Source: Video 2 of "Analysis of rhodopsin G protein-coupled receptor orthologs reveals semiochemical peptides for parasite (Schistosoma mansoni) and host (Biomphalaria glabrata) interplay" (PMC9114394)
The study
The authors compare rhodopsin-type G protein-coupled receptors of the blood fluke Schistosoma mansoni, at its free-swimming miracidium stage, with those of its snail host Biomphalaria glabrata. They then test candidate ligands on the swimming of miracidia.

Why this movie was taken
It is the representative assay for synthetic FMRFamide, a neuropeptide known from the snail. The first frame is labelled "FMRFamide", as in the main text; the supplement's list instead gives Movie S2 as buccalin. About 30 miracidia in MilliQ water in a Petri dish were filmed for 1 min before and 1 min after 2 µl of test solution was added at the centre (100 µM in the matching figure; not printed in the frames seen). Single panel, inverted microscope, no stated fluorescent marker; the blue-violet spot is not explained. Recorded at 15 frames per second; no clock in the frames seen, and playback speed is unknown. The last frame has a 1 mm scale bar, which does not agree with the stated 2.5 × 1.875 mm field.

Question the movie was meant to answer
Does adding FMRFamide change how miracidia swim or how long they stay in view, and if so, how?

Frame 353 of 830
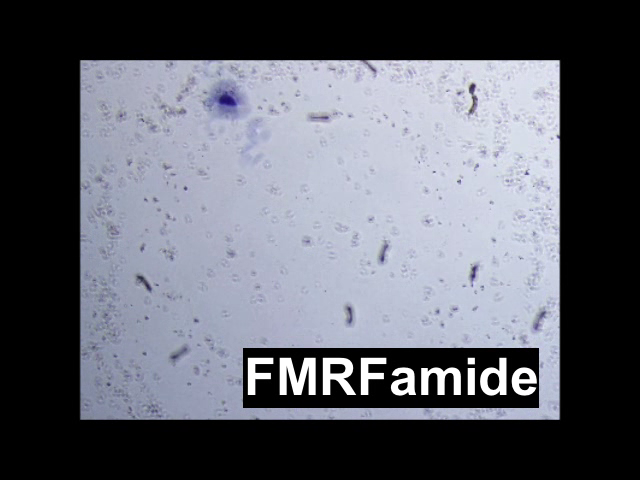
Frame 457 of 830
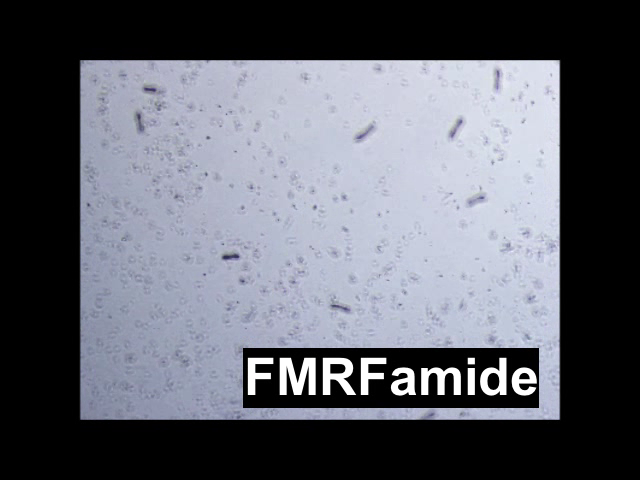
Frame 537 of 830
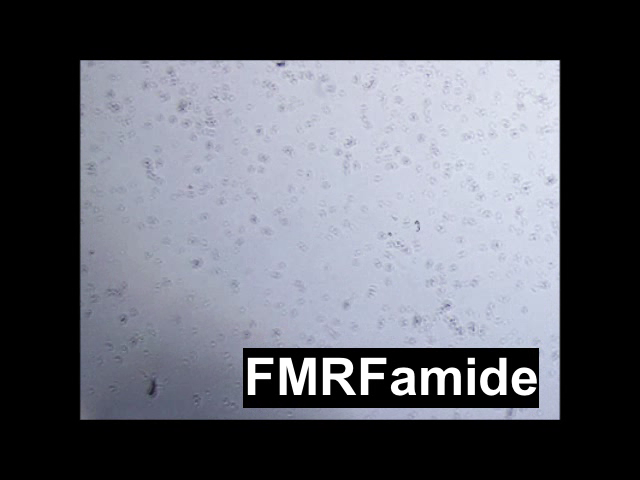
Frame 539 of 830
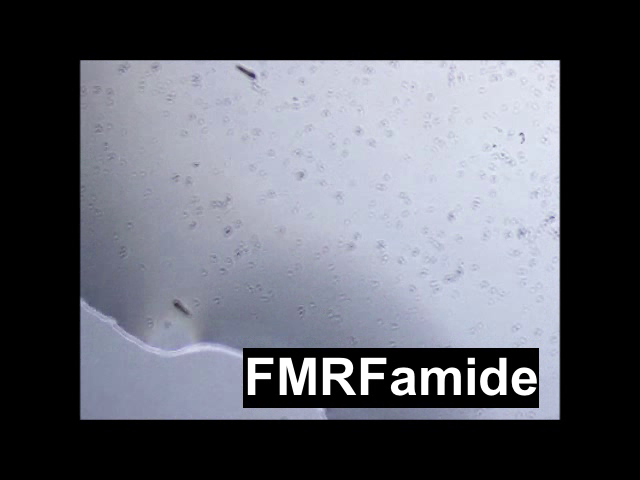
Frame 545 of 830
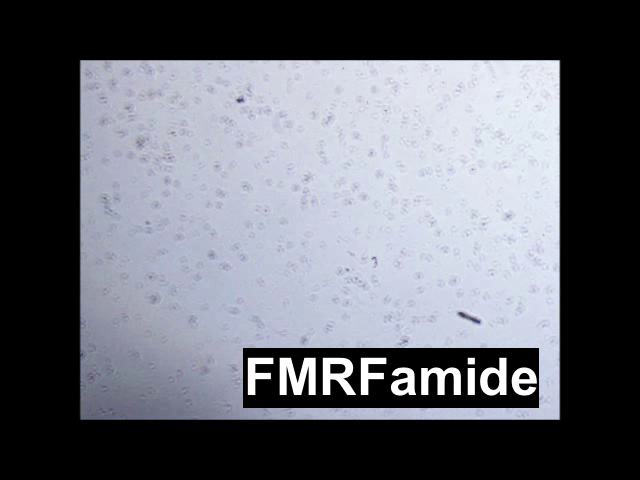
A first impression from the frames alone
The gathering looks like a ring: few larvae sit at the drop centre itself. Seen: I marked larvae by eye on the contact-sheet frames that include the drop site (261–426, 497, 633, 687, 734–829). Roughly 14 of about 175 sightings lie within about 0.7 mm of the estimated drop centre. That circle covers about 18% of a view, so an even spread would give roughly twice as many. Frames 379, 403, 767 and 829 show an almost empty middle with larvae around it; 426, 758 and 687 are partial exceptions. Inference: simple attraction to a point should fill the centre. A sparse middle would fit larvae that turn back as they swim out through a falling peptide concentration, slow only within an intermediate range, or cross the strongest zone quickly. Outward flow could also have carried the peptide to the rim. The earlier notes treat the gathering as one patch and do not describe this. The estimate is rough because the centre comes from one frame of a moving object, larvae were placed on small images, and neighbouring frames are not independent.

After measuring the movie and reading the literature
Fluke larvae gather thinly at drop centre
After a drop of either of two snail peptides (one movie each), blood-fluke larvae gathered with a thinner middle, at about a third to half of the density 1.1 to 1.4 mm out; a distinct ring is clear only with buccalin, and the cause is untested.

The tests that would settle the cause are missing: larvae move too far between kept frames to measure turning, the peptide is undyed, and no water-drop movie exists. What follows concerns where larvae were, in one movie per peptide.

Before the drop miracidia cross singly. Afterwards they gather, and the paper calls this concentrated around the peptide. The middle of the gathering is thinner than its surroundings. Within 0.7 mm of the FMRFamide drop centre I counted 68 sightings where 113 were expected, and later 78 where 126 were expected. Core density was 0.53 [0.31-0.79] and 0.55 [0.40-0.71] of that at 150-200 px, and moving the centre 30 px kept a deficit. Planted larvae were recovered equally in all zones.

'Ring' is less secure. In the first FMRFamide stretch density does not fall outside the peak. The hollow is off-centre by up to about 80 px; the drop centre is only among the emptiest 24-31% of discs; the label hides one sector, and one of five readable sectors in the second stretch has no deficit.

Buccalin gives the clear case: core/rim 0.36 [0.25-0.48] against 0.86 [0.35-1.45] before the drop, falling again outside, with the emptiest disc on the swept circle's centre. So 3 of 3 post-peptide stretches, in 2 of 2 peptide movies, have a thin middle; a distinct ring with a clear outer fall is seen in 1 of 3.

Serotonin weakens specificity. Its first stretch gives 0.61 [0.38-1.00], indistinguishable from FMRFamide, its second 1.26 [0.78-2.15], with few larvae.

The core is not avoided: its density rose about fourfold in buccalin, and from nearly nothing in FMRFamide. The likeliest reading is the boundary reaction, in which larvae turn back on leaving a favourable patch. A 2025 study showed this for snail-conditioned water, with border accumulation and none at the source. Outward flow making the rim the strongest zone, local slowing (suggested only in buccalin), or a mechanical drop effect stay open.

The source paper's Fig. 3 'After' panels draw the thin middle; the passages read do not mention it. What is left as new is a measurement of this pattern for two single peptides: a new case of a known behaviour, with its mechanism untested.

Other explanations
(a) Landing flow pushed peptide outward, so the rim is the strongest zone and larvae gather where peptide is strongest: about 25%. For: peak near the swept edge. Against: nothing measured; peptide undyed.
(b) Slowing at the rim or fast crossing of the core: about 10%. For: buccalin, staying within 12 px is 0.24 (chance 0.11) at 155-190 px vs 0.04 (chance 0.02) in the core. Against: in FMRFamide the excess is 0.10/0.03 vs 0.04/0.00 and 0.09/0.04 vs 0.04/0.02, small and unclear.
(c) Swept debris or any drop's mechanical effect, without chemistry: about 12%. For: first serotonin stretch 0.61; no water movie to measure. Against: second serotonin stretch 1.26; the paper reports no behaviour change with MilliQ water, but shows no spatial data for it.
(d) Artefact of centre, detection, label or edges: about 3%. Against: planted larvae, area correction, centre shifts. For: label hides one sector.
(e) Larvae from outside have not yet filled the middle: about 5%. For: buccalin core rises 0.07 to 0.67 over the stretch. Against: hollow remains in FMRFamide frames 715-829.

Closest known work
Nearest: PMC12704881 (opened by excerpts; PLoS Pathogens 2025). S. mansoni miracidia accumulate along the border of pre-diffused snail-conditioned water, never next to the source, with more turning out than in; credits the classical 'boundary reaction'. Same animal and same thin-centre, full-edge pattern. Differs: snail-conditioned water in arenas. Left as new: only that drops of FMRFamide and buccalin give a measured thinner middle, one movie each; the source figure already draws it.
PMC6358113 (opened): same drop assay with P12; congregation at the application site, slower and more convoluted paths; no ring in passages read, figures not seen.
PMC9589101 (opened): aggregation and chemoklinokinesis around snail-conditioned water; no spatial profile in passages read.
PMC7960630 (opened): bacterial chemokinesis model; distant.
PMC13026224, PMC7369018, PMC12236672: not opened.

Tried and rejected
Tracking speed and turning against radius: unusable; 14-32 short tracks per stretch, biased to slow larvae, no clear rise in turning at the rim. Body axis against radius: near random except a slight tangential tilt beyond 230 px in FMRFamide (0.37 and 0.38, +/-0.04; random 0.5), not in buccalin (0.46 +/-0.05). Body length nearly flat. Serotonin first measured from the field centre, then from its own drop centre, read by eye from a check. Violet spot masked in buccalin counts.

